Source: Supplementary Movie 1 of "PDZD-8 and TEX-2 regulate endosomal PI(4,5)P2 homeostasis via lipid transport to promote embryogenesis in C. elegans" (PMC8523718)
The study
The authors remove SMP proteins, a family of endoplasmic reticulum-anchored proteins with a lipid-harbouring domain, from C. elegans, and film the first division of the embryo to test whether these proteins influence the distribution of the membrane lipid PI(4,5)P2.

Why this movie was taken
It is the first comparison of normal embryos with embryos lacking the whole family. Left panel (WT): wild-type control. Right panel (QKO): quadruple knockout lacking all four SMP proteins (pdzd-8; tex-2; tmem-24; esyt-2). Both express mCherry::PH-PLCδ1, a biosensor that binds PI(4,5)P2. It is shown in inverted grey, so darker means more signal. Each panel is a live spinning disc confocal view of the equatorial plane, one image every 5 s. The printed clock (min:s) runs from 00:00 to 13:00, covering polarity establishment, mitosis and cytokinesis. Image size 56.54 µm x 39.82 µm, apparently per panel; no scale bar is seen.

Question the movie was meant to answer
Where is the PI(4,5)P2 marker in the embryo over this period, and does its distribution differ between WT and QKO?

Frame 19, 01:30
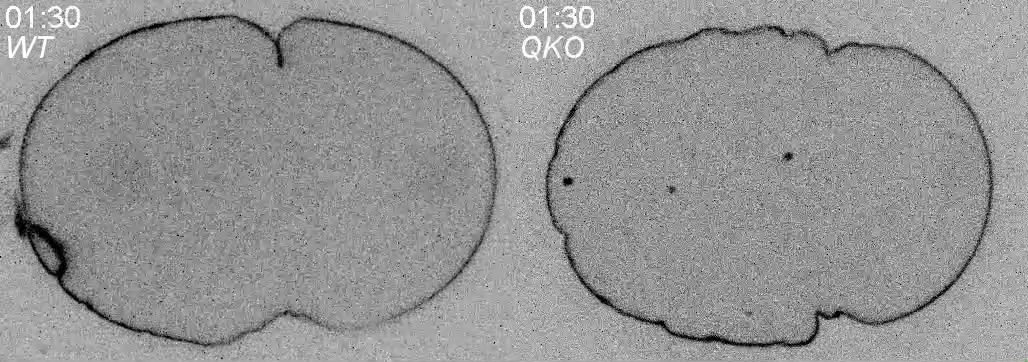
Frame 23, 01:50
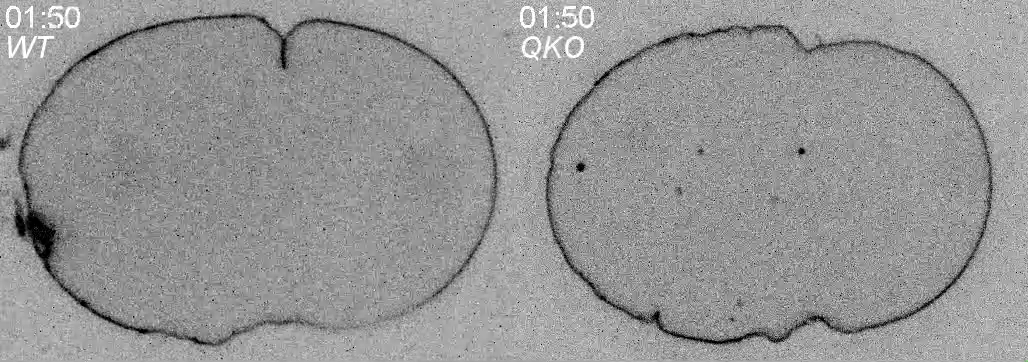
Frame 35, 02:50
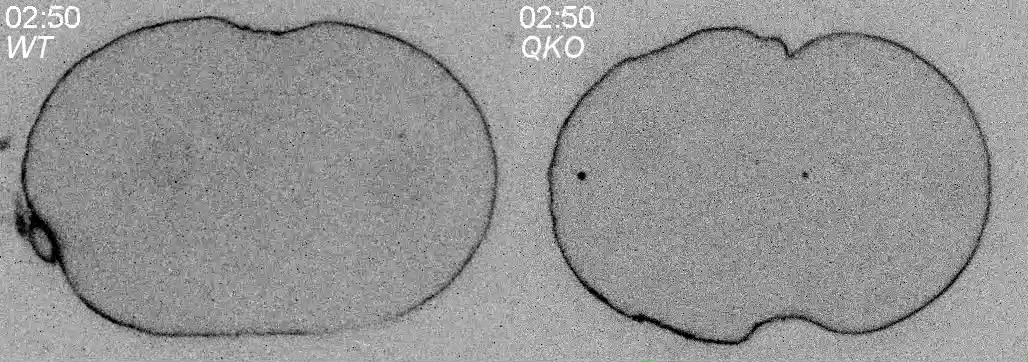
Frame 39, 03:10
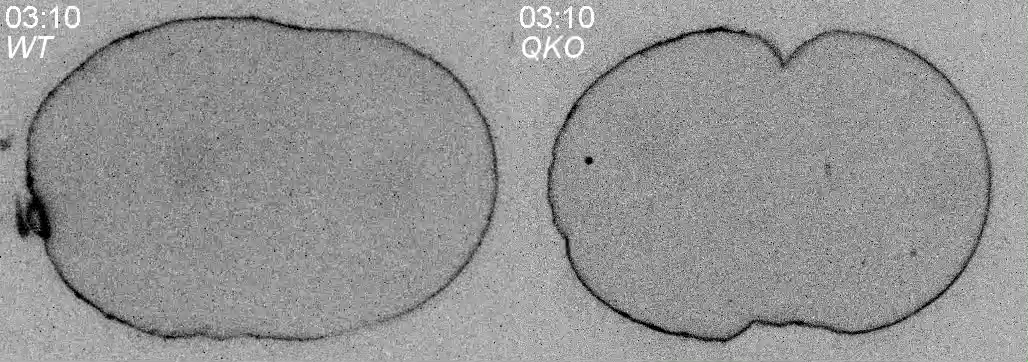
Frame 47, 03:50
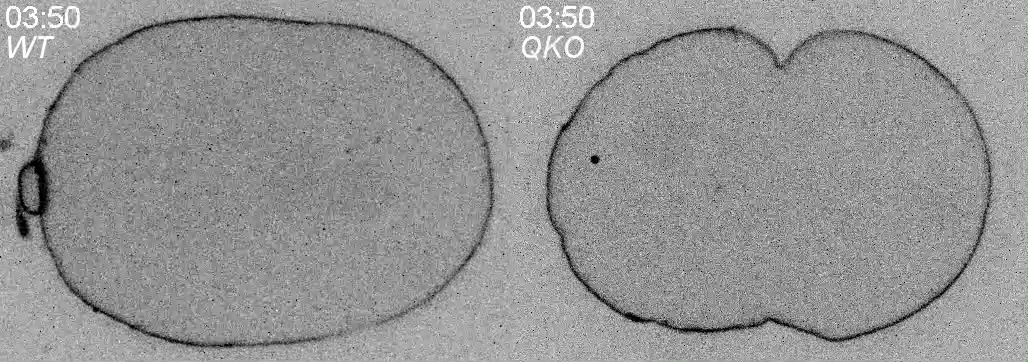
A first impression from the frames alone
Without SMPs, PI(4,5)P2-positive bodies become large and long-lived, so size and persistence separate the genotypes better than presence or darkness. Seen: QKO carries compact PH-positive bodies about 1 µm across for minutes at a time (about 01:10-04:15, 05:05-05:30, 06:45-11:30). WT has none comparable at first, then one of 0.6-0.9 µm at about 07:10-09:40 that is equally dark at its best. Known: PI(4,5)P2 is normally kept mostly at the plasma membrane, and lipid-transfer proteins can act at ER-plasma membrane contacts. Inference: SMP loss may slow the stripping of PI(4,5)P2 from internalised membrane, or let small carriers fuse, rather than create a new class of body. This is the movie's main answer, but it rests on one embryo per genotype and one plane.

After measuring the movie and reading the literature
Two mutant bodies brighter, not clearly larger
In one worm embryo lacking four lipid-transfer proteins, as the source paper reports, PI(4,5)P2-marked vesicles appear early; two of the five measured were brighter and stayed in view longer than any of the four measured in one normal embryo, but whether they are larger cannot be told from this display-clipped movie.

Tests that the claim needs but that could not be run: z-stacks, unclipped raw data, replicate embryos, rescue. Cause, true size and true lifetime are therefore untested here.

Does losing all four SMP proteins change where PI(4,5)P2 sits? Yes, as the authors report. In this one mutant embryo compact marked bodies lie in the cytoplasm from the first minute, when the normal embryo has almost none; the normal embryo gains its own from mitosis on and exceeds the mutant in detections in minutes 10 and 11, though not in minute 9 or among the strongest spots. The paper plots this for 13 and 15 embryos: a significant excess in polarity establishment, none later. So presence, read by stage, does separate the genotypes.

The reader ranked size and persistence above presence. Size is unresolved. The two main mutant bodies read 0.70 and 0.76 um against 0.52 um for the best normal one, but they are clipped at the display limit, and clipping alone widens a fixed spot. Fits that allow for clipping give about 0.55 um for both, with 2.3-2.6 times more signal in those two bodies. Three findings go against a simple brightness account: the other three mutant bodies are no brighter than normal ones, an unclipped mutant body measures 0.64 um, and the fit cannot tell a flat larger body from a brighter one.

Persistence is weak. Two of five mutant bodies stay in view 240-320 s, beyond the normal maximum of 185 s with gaps; the other three (75-145 s) overlap normal ones. The anterior body fades and returns nearby, so its early loss looks like focus. In a second mutant embryo 1 of 21 tracks lasts beyond 60 s, at 185 s. Myosin-marked bodies last up to 155 s in the quadruple mutant; no large interior body was seen in the normal frames viewed. One plane gives viewing time, not lifetime.

The idea that SMP loss slows removal of PI(4,5)P2 from internalised membrane is the paper's model, resting on dynamin RNAi in the phosphatase-depleted double mutant and absence of PPK-1 in QKO. The movie does not test it. No fusion was seen in the crops viewed.

Nearest result: the source paper itself; PMC6408333 shows the same lipid phenotype in Drosophila cells. What remains is a size and lifetime comparison of quadruple mutant and normal embryos, which I did not find in the parts read; size is plotted only with phosphatases also removed. Figs 5-8 and Supp Fig 2-9 images were not viewed.

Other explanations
1. The two bodies are truly larger and clipping adds to it. For: flat dark cores; 0.64 um unclipped QKO body; 0.5-3.8 um vesicles in unc-26;DKO;ocrl-1(RNAi). Against: equal clip-aware widths, but that fit is degenerate with a flat disc. About 40%.
2. Persistence is mainly single-plane and threshold sampling. For: fade and return at f54-65; the paper says puncta leave the plane; only 1 of 21 Movie 2 tracks is long. Against: 130-240 s tracks in Movie 1. About 50%, compatible with the main explanation.
3. Fusion of small carriers. None seen in the crops viewed, which do not cover every frame or plane. About 10%.
4. New local PI(4,5)P2 synthesis. Against: PPK-1 absent from puncta, reported by the paper. About 5%.
5. Noise or codec artefact. Against: bodies tracked for minutes, and NMY-2 labels most puncta in QKO. Under 2%. A difference in panel scaling remains possible for brightness.

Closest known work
PMC8523718 (source, opened): nearest. Same bodies, genotypes and mechanism; plots number and total intensity. Left over: a QKO v WT size or lifetime distribution, which this movie cannot supply.
PMC6408333 (passages opened): PI(4,5)P2 and actin on endosome-derived vacuoles after loss of dIPIP or dOCRL in Drosophila cells; same lipid phenotype, different proteins and cells.
PMC7486383 and PMC7371716 (abstracts only): PDZD8 at ER-endosome contacts; endosome disturbance or localisation, a different system.

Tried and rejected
Automatic rim mask failed on WT; a slower rim tracer returned nothing; the first Movie 2/3 detector counted label text and furrow and missed inverted Movie 3, redone in a check, which still catches WT furrow tips; the first clip-aware fit crashed, rerun in a check. Rejected: size as the better discriminator; 'equally dark' as a measurement; death of the anterior body at 04:15. Withdrawn from my first draft: that QKO bodies in general are brighter (only 2 of 5), and that minute-scale persistence repeats as a genotype difference.

